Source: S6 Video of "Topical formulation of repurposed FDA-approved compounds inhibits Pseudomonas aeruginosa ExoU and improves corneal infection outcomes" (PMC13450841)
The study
The authors look for approved drugs that block ExoU, a toxin that some Pseudomonas aeruginosa strains inject into host cells, and test them on human corneal cells infected with clinical keratitis isolates. Isolates in their panel carry either the exoU or the exoS toxin gene.

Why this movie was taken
It is one of a pair showing infection with each type of isolate. Here HCE-T human corneal epithelial cells, about 80% confluent in a 96-well plate, are infected with exoS-positive clinical isolate 76026 at 10 bacteria per cell. No inhibitor is mentioned. The single panel merges oblique transmitted light (grey background) with calcein-AM, a live-cell dye (apparently the yellow-green), and ethidium homodimer, which marks cells with damaged membranes (apparently the red). Widefield, 5x objective, one image every 0.5 h. The caption says 4.5 h, but the file has 17 frames and a methods table mentions 8 h, so the total time is unsure. No clock or scale bar.

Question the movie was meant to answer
What happens, if anything, to the shape, arrangement and dye signals of the cells during infection with this isolate?

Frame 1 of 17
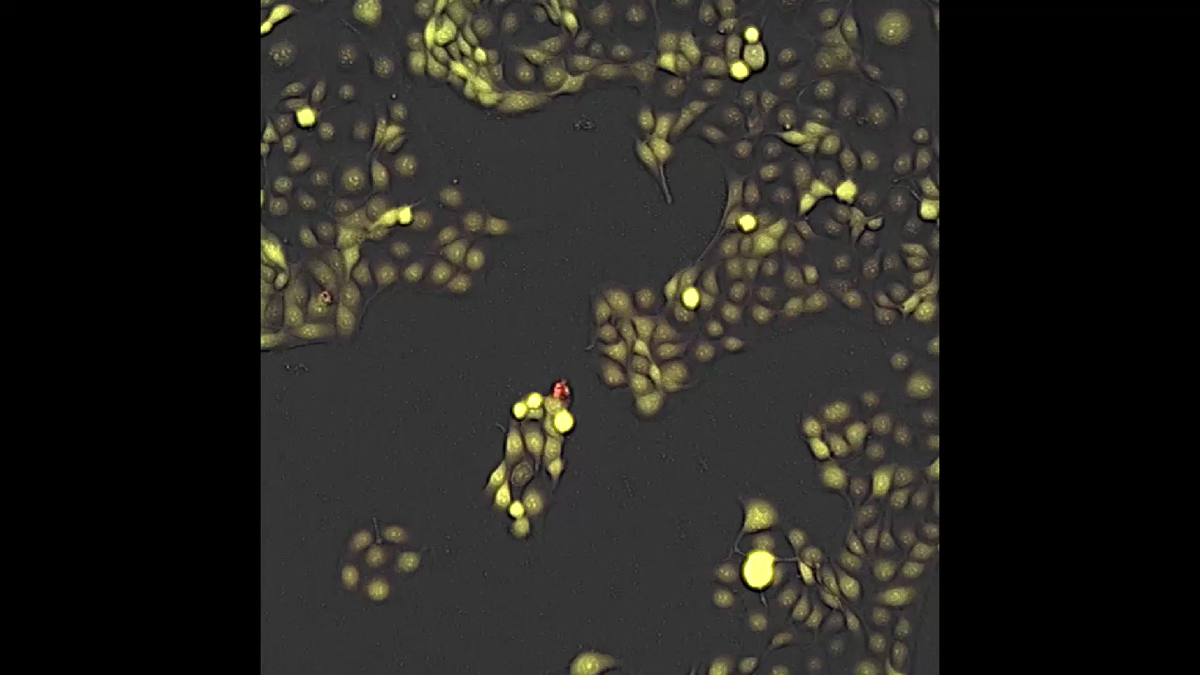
Human corneal epithelial cells are growing here as a living, partly joined sheet, at or near the start of their encounter with *Pseudomonas*. Such cells normally spread on actin-anchored adhesions, hold their neighbours through junctions and crawl into open space. Accordingly, most lie flat in cobblestone islands around cell-free gaps, and some at the island edges stretch out tapered processes.

Nearly every cell holds calcein, so its esterases work and its plasma membrane is sealed. Flat cells look dim and the scattered compact, round ones very bright, probably because a rounded cell is thicker and packs more dye into its outline; these could be dividing or loosely attached cells, so rounding at this point need not mean intoxication. Ethidium homodimer, which reaches nucleic acid only through a damaged membrane, marks just a couple of cells, one at the tip of the small isolated island and one in the sheet at the left, a low background of death.

The bacteria cannot be made out at this magnification. In other work, ExoS is injected on contact through the type III needle; its RhoGAP and ADP-ribosyltransferase activities collapse actin and disable Ras-family signalling, whereas ExoU, a phospholipase, lyses membranes quickly. The test is whether these cells lose shape and adhesion before, or without, losing membrane integrity.

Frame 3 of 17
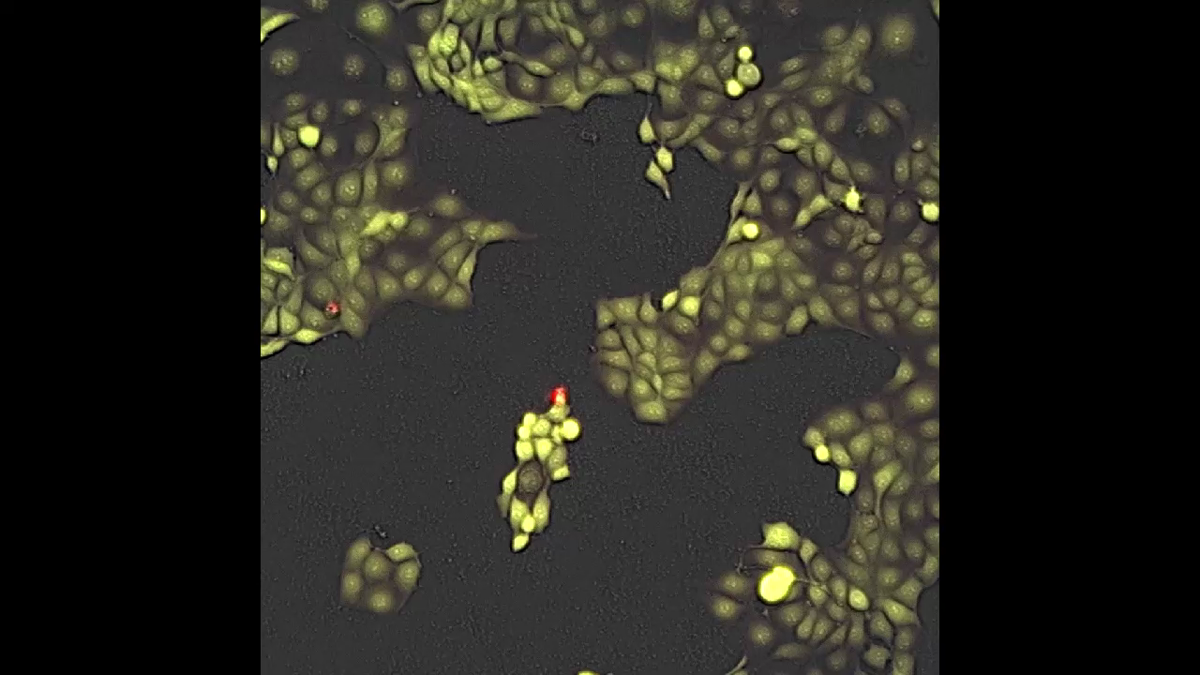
The epithelial cells are beginning to pull in their edges while their membranes stay sealed, mostly in the second half of this hour. In the isolated island, cells draw in their tapered processes and become compact and calcein-bright, though one large dim cell stays spread. The trailing cells below the upper sheet separate into small diamonds, and sheet margins turn sharp and angular. Many sheet cells now show calcein out to their borders, as if thin lamellae had thickened; continued dye loading or a focus change could contribute.

Ethidium homodimer brightens in the same two cells but marks no clear new wave of death, so shape is changing ahead of lysis. That order would fit Rho inactivation by injected ExoS, or ADP-ribosylation of its cytoskeletal targets, weakening actin and adhesions, but ordinary contractility or migration could still explain such modest retraction. Fine grain now fills the cell-free gaps, possibly multiplying bacteria, though altered contrast is an alternative.

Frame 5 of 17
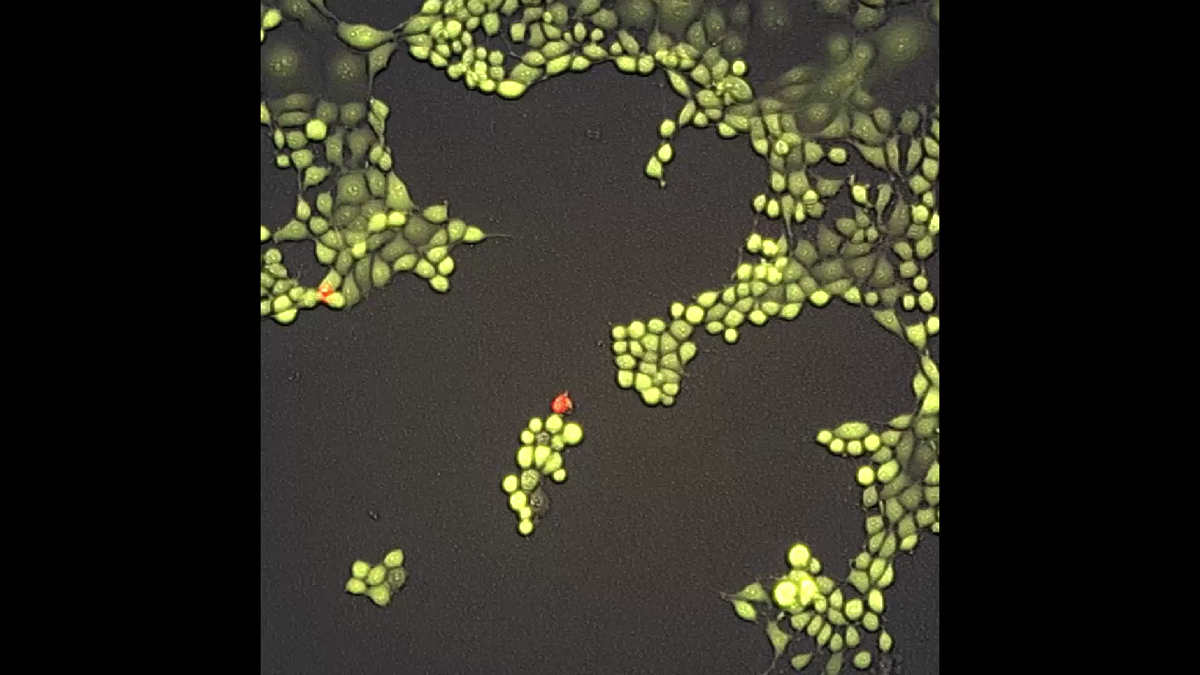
The epithelial cells are now losing their spread shape across most of the sheet within about an hour, too widespread for the ordinary crawling I allowed earlier. Rounding runs inward from free margins: rim cells of the central lobe bead up first, then its interior cells follow. Cells shrink apart, opening slits within the sheet, yet thin tethers remain where adhesions or junctions still hold. In other work *Pseudomonas* binds and injects exposed edge cells more readily, which could explain this order; looser anchorage there is an alternative. Loss of Rho and Ras-family signalling through ExoS would fit, though no toxin is seen directly.

Most rounded cells keep bright calcein, and ethidium still marks essentially the same two dead cells, so detachment is outrunning lysis. A few compact cells in the two small islands are now dim and grainy without obvious ethidium. Since thinness cannot explain this, they may be leaking or exporting calcein. Broad cells near the top remain flat, though blur hides their edges.

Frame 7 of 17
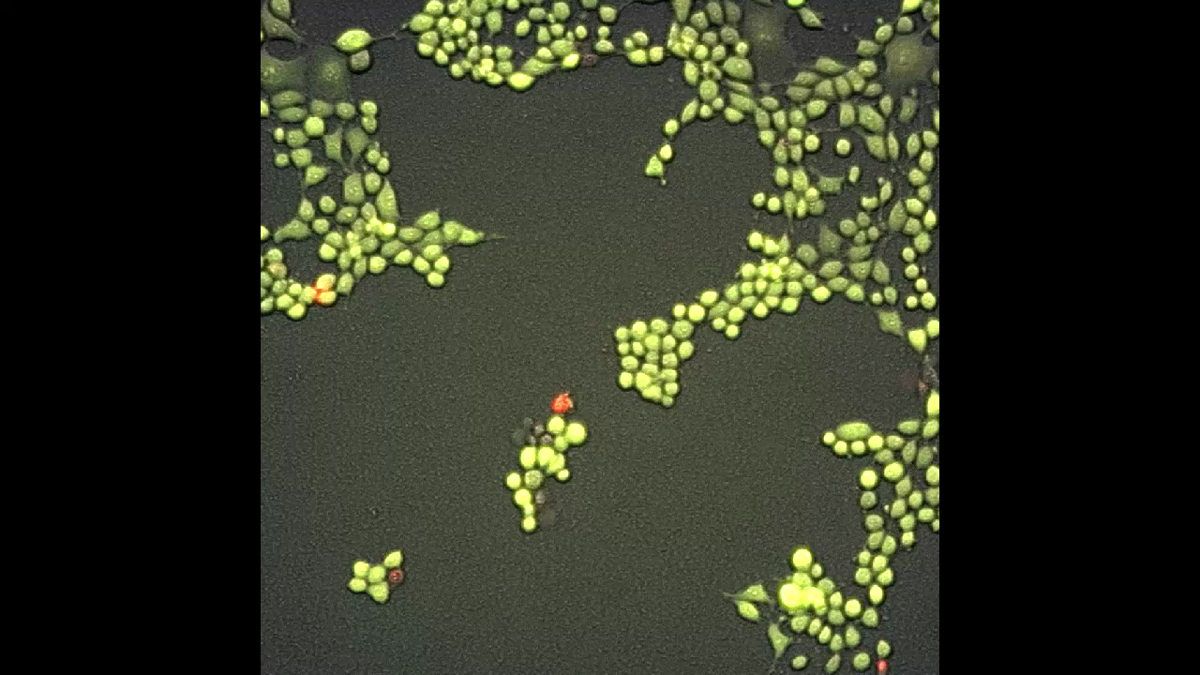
The epithelial cells are completing the collapse in shape, and a few are now losing membrane integrity. Rounding has reached cells that earlier stayed spread: the interior of the right-hand sheet has broken into separate ovals, and many of the broad upper cells have contracted, though a few blurred ones persist. Thin retraction fibres remain, so some anchorage outlasts the loss of cell tension and spreading. Most cells keep calcein.

The dim cell in the smallest island lost calcein first and takes up ethidium only in the latest half hour. This favours leakage over dye export there, perhaps through small lesions that widen. In the elongated island, two bright cells turn grey within that half hour, with pale, balloon-like outlines, but no clear ethidium yet. A few other cells, including one at the lower sheet edge, become ethidium-positive.

Death is thus sparse and trails rounding, consistent with ExoS-driven cytoskeletal failure; translocon pores or inflammasome-driven lysis could also permeabilize these cells.

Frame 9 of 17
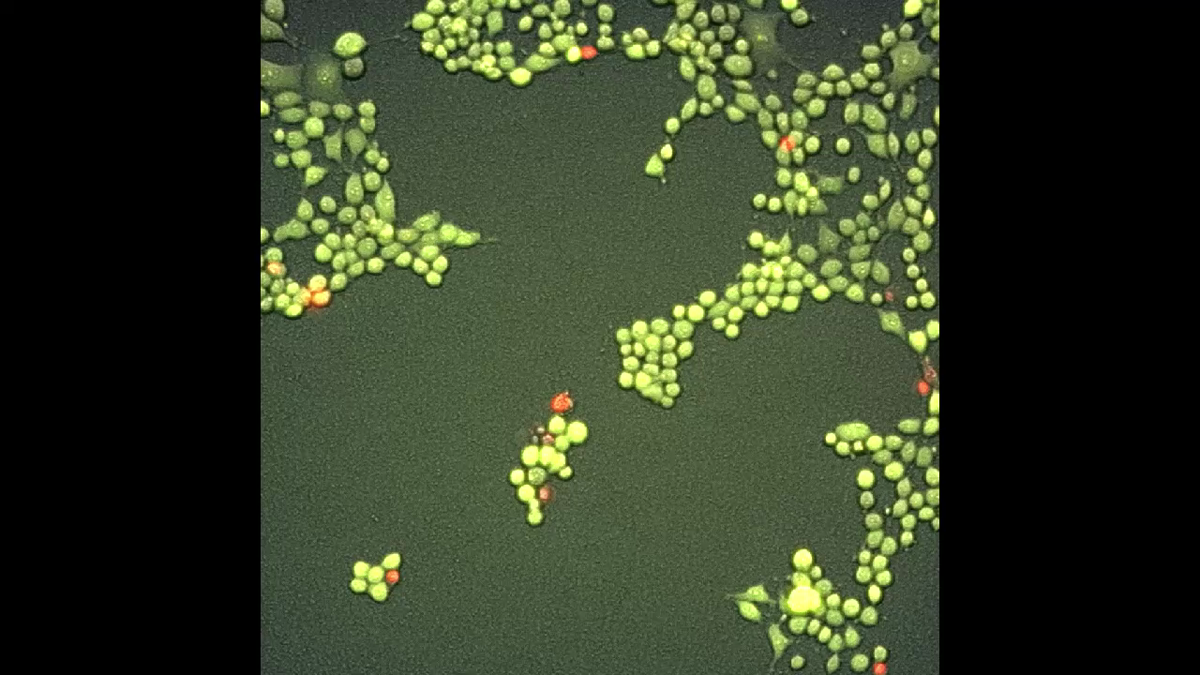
The epithelial sheet has largely finished collapsing, and the slower process is now membrane failure in scattered single cells. Most rounded cells barely move and keep calcein, held by remaining tethers and contacts. Rounding continues only in stragglers, such as the broad upper-right cell, now drawn in to an angular outline; some left-sheet cells stay tapered.

New ethidium appears mainly in cells that had already dimmed. The dark cell on the upper rim becomes clearly positive within the first half hour, while the grey cells of the elongated island stain only faintly by the end, as their balloon-like outlines fade. This strengthens the leakage reading: calcein escapes first, then ethidium reaches and accumulates on nucleic acid. Still, only about ten cells are positive, so rounding does not commit cells to prompt lysis, as expected for ExoS-type cytoskeletal injury.

The cell-free medium also brightens steadily, possibly from released calcein, dye cleaved outside cells or bacterial fluorescence, though display scaling could contribute.

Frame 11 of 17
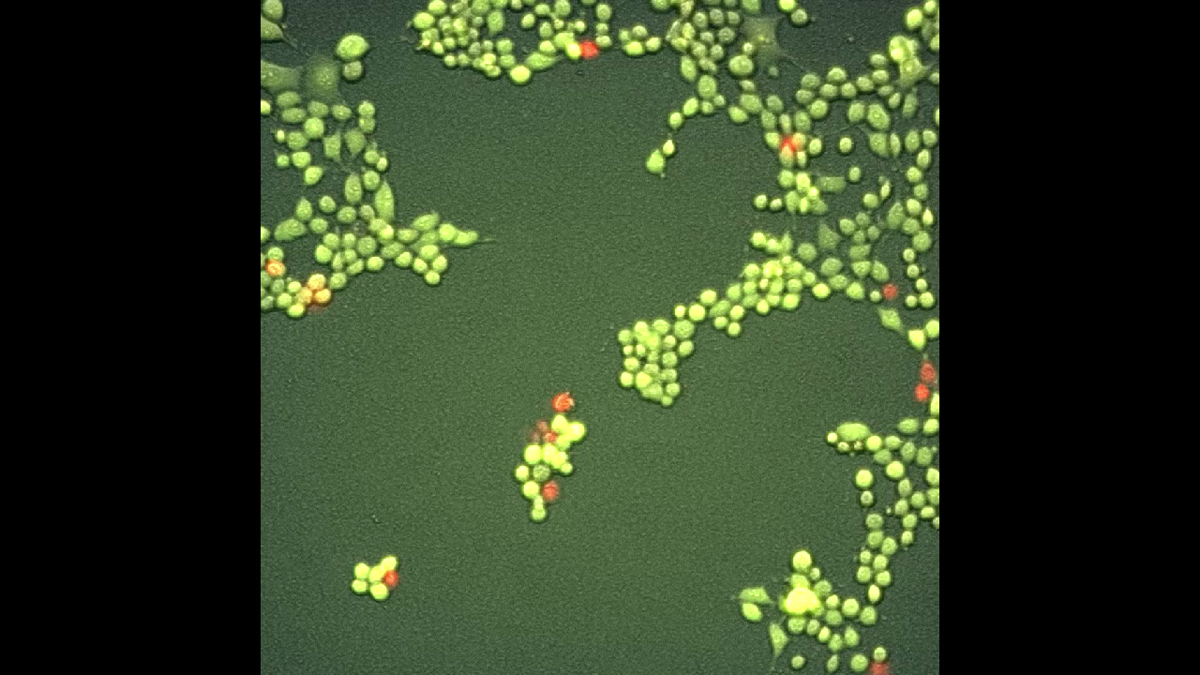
The rounded epithelial cells are holding steady: the collapse in shape is nearly over, and the cells already damaged are becoming more permeable with almost no new ones joining them, about eleven ethidium-positive sites throughout. Ethidium strengthens over the full hour in the small cell at the lower edge of the right-hand sheet, its neighbours farther down that margin, and the faint grey cells of the elongated island. This supports the order of calcein loss first, then gradual ethidium binding to nucleic acid.

A different kind of damage starts at the upper end of the lower-right sheet, where two adjacent round cells shrink and break into calcein-bright beads one after the other, still without ethidium. That looks like apoptotic fragmentation, though no marker here identifies it.

Most other cells keep calcein, so loss of spreading still does not bring prompt lysis. The broad upper-right cell contracts, and the round neighbours on its edge end up heaped against it as a bright pile, probably drawn in through surviving contacts. A tapered cell beside the lower-right cluster withdraws its process, and cells in both small islands bunch closer.

The medium brightens further although few cells die. Lysis alone is therefore an unlikely source; leakage from living cells, extracellular dye cleavage or bacterial fluorescence could contribute, and display scaling remains possible.

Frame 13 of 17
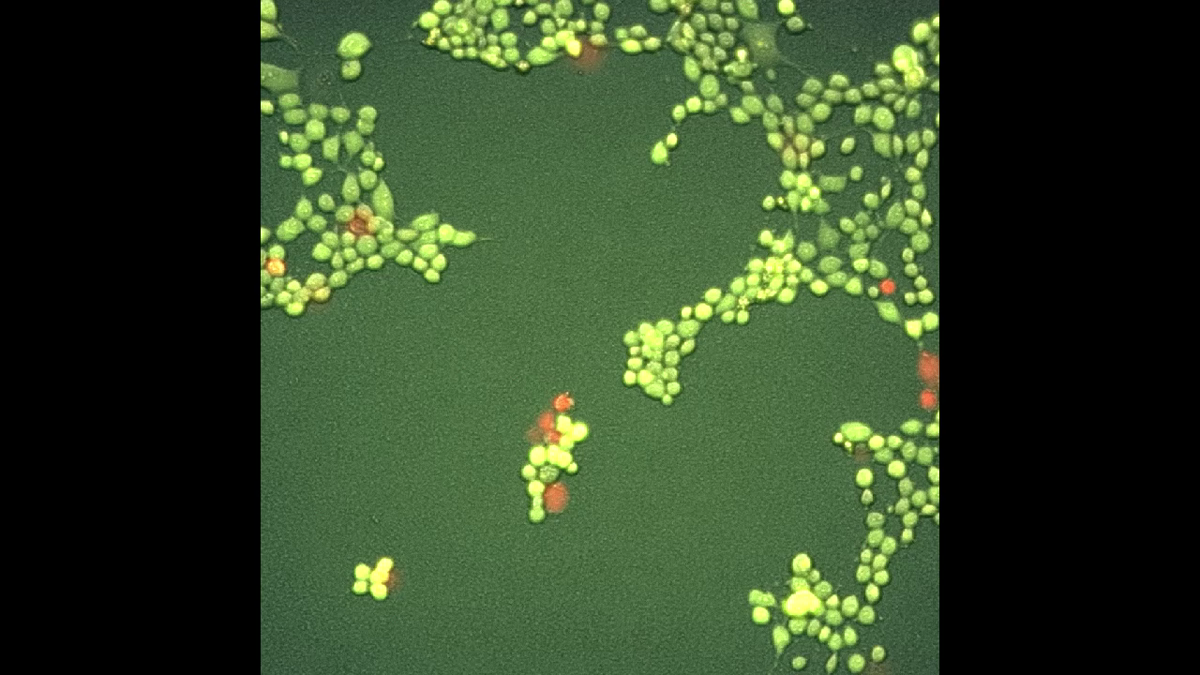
Individual epithelial cells are now dying in at least two ways on top of the finished collapse in shape. Several more rounded cells, notably along the central lobe, its neighbouring strand and the upper sheet's rim, shrink and break into small calcein-bright beads without ethidium. Sealed fragments of this kind suggest apoptosis-like blebbing. The seal need not last: at the upper end of the lower-right sheet, the first cell to bead loses its calcein, and a faint ethidium haze follows half an hour later, as in secondary lysis. In other cell types ExoS can trigger apoptosis, with both its ADP-ribosyltransferase and RhoGAP activities implicated (PMC6145893), but no death marker here identifies the pathway.

Other cells fail at the membrane. One broad upper-left cell loses its calcein within the latest half hour, leaving a grainy remnant without clear ethidium, so it may have lysed or detached. A cell within the left sheet gains ethidium over both intervals.

Older ethidium signals spread into larger, hazy patches or fade, probably as dead nuclei swell and release DNA, although corpses lifting out of focus could look similar. Counting ethidium-positive cells therefore underestimates cumulative death, yet most cells still retain calcein.

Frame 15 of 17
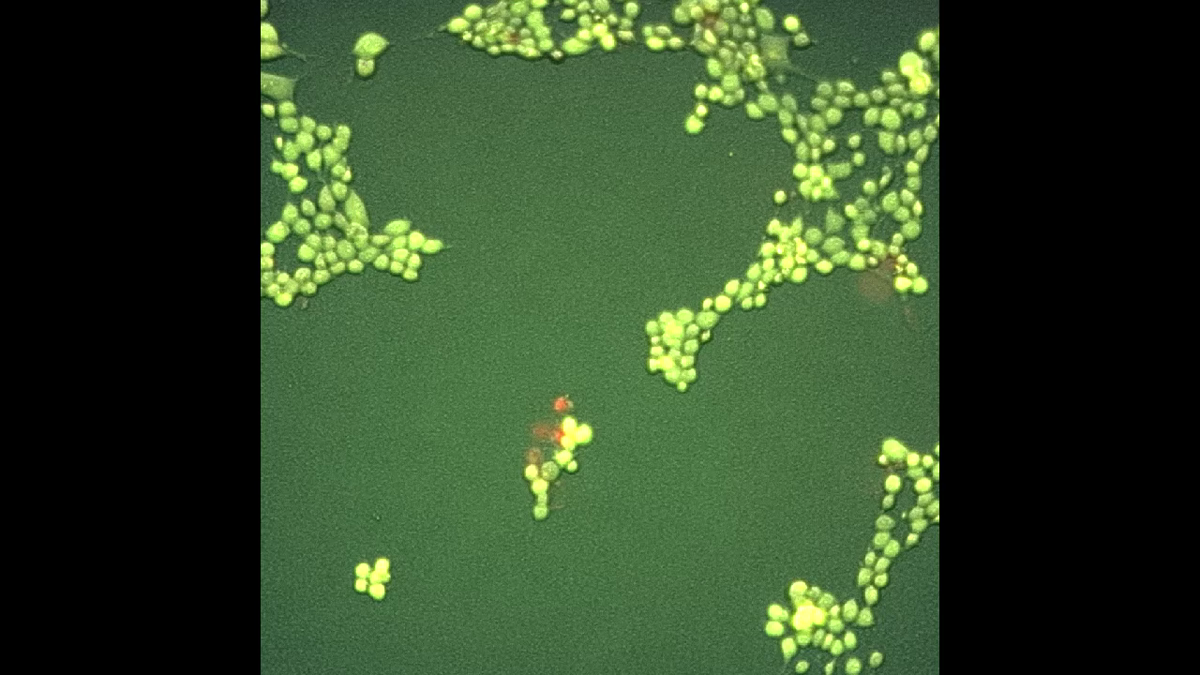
The rounded epithelial cells are now retracting as connected groups, so the earlier "finished" collapse applied to single cells, not to the sheet. Mostly in the second half hour, the left sheet draws away from the open gap by about one cell diameter, while the central lobe and lower-right sheet move about as far the opposite way. The upper group travels farthest, sliding roughly one and a half diameters along the gap toward the right-hand mass; the process-bearing pair nearby shifts the same way but less. The small islands and debris on the substrate stay put, which excludes stage drift. Probably cell–cell contacts still carry residual tension while weakened substrate adhesions let go.

Cells also keep dying. In the elongated island two lose calcein, and faint ethidium follows where one had been bright. The upper-left remnant briefly becomes a wide, faint ethidium patch, then vanishes, which favours lysis over the simple detachment I had left open. Likewise, the compact positive cell at the right-hand sheet's lower margin turns hazy within the latest half hour, and several older signals disappear, probably as DNA disperses or corpses lift away. Ethidium is thus falling while cumulative death rises, yet most cells retain calcein.

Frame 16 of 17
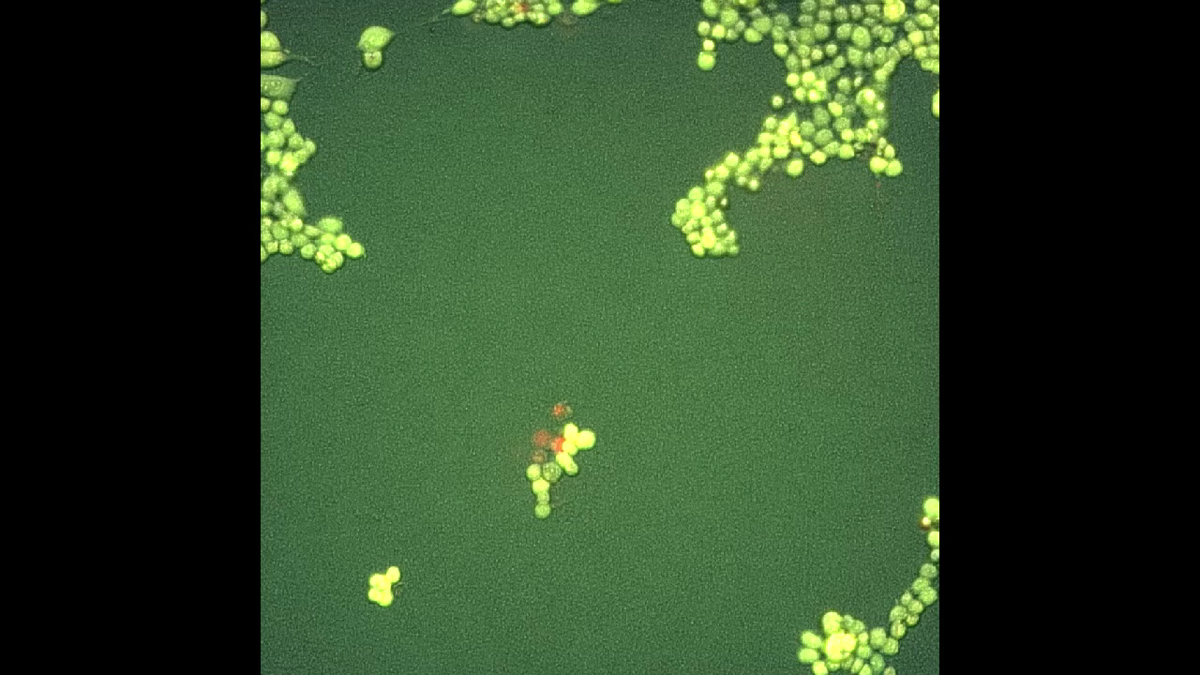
The epithelial sheet is now peeling off its substrate as joined, mostly living groups, much faster than in the previous interval. Within half an hour the central lobe, its strand and the whole right-hand mass move upward together by about six cell diameters, while slits inside that mass close as cells pack. The upper group, already sliding, withdraws until only its lower rim remains in view. The left sheet and lower-right strand also retreat from the gap, each toward its own side, so the groups diverge from the central opening. Neighbours largely keep their order, so cell–cell contacts are carrying the load.

The small islands and the upper-left cells with processes shift by less than a cell diameter and in different directions, making stage drift or uniform fluid flow unlikely. Probably the last substrate anchors fail in a cascade and stored or residual myosin tension recoils the sheet, though this leaves unclear how completely ExoS-type activity blocks contractility.

Most visible cells retain calcein; their loss from view is mainly displacement, not lysis. The ethidium haze beside the right-hand sheet thins further, fitting DNA dispersal, while a faint trace travels with that margin, apparently still tethered.

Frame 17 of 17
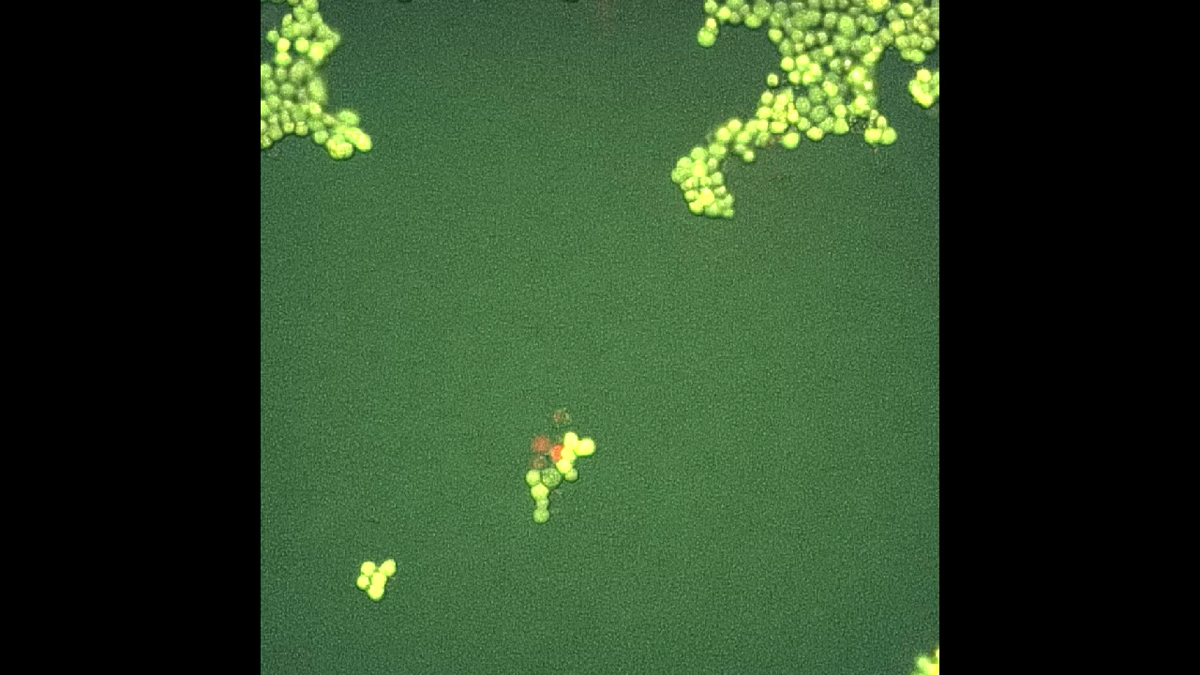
The epithelial sheet keeps peeling as joined, living groups, and the last firmly held cells beside its upper edge have now lost their places. The left sheet moves fastest, about five to six cell diameters, and now upward rather than sideways, carrying its foot-like tip with it. It sweeps across the ground where the process-bearing cells I used as a fixed reference had stood; these are no longer recognisable, either gathered into the sheet or carried out of view, so their anchorage was only delayed. The last of the upper group has gone too. The right-hand mass moves only one to two diameters and keeps its cell order, while the lower-right strand retreats the opposite way. The small islands shift only slightly and in different directions, still arguing against stage drift. Residual tension through cell–cell contacts is probably pulling, though drag on loose sheets could help.

Almost all visible cells retain calcein. Ethidium persists mainly in the elongated island, where one old corpse fades.

Overall, rounding came first, scattered membrane failure followed, and sheet detachment came last but removed mostly calcein-positive cells, so loss of shape and grip affects far more cells than lysis. That fits ExoS-type cytoskeletal injury. However, without toxin mutants or uninfected cells here, that cause remains inferred, and departed cells' fate is unknown.

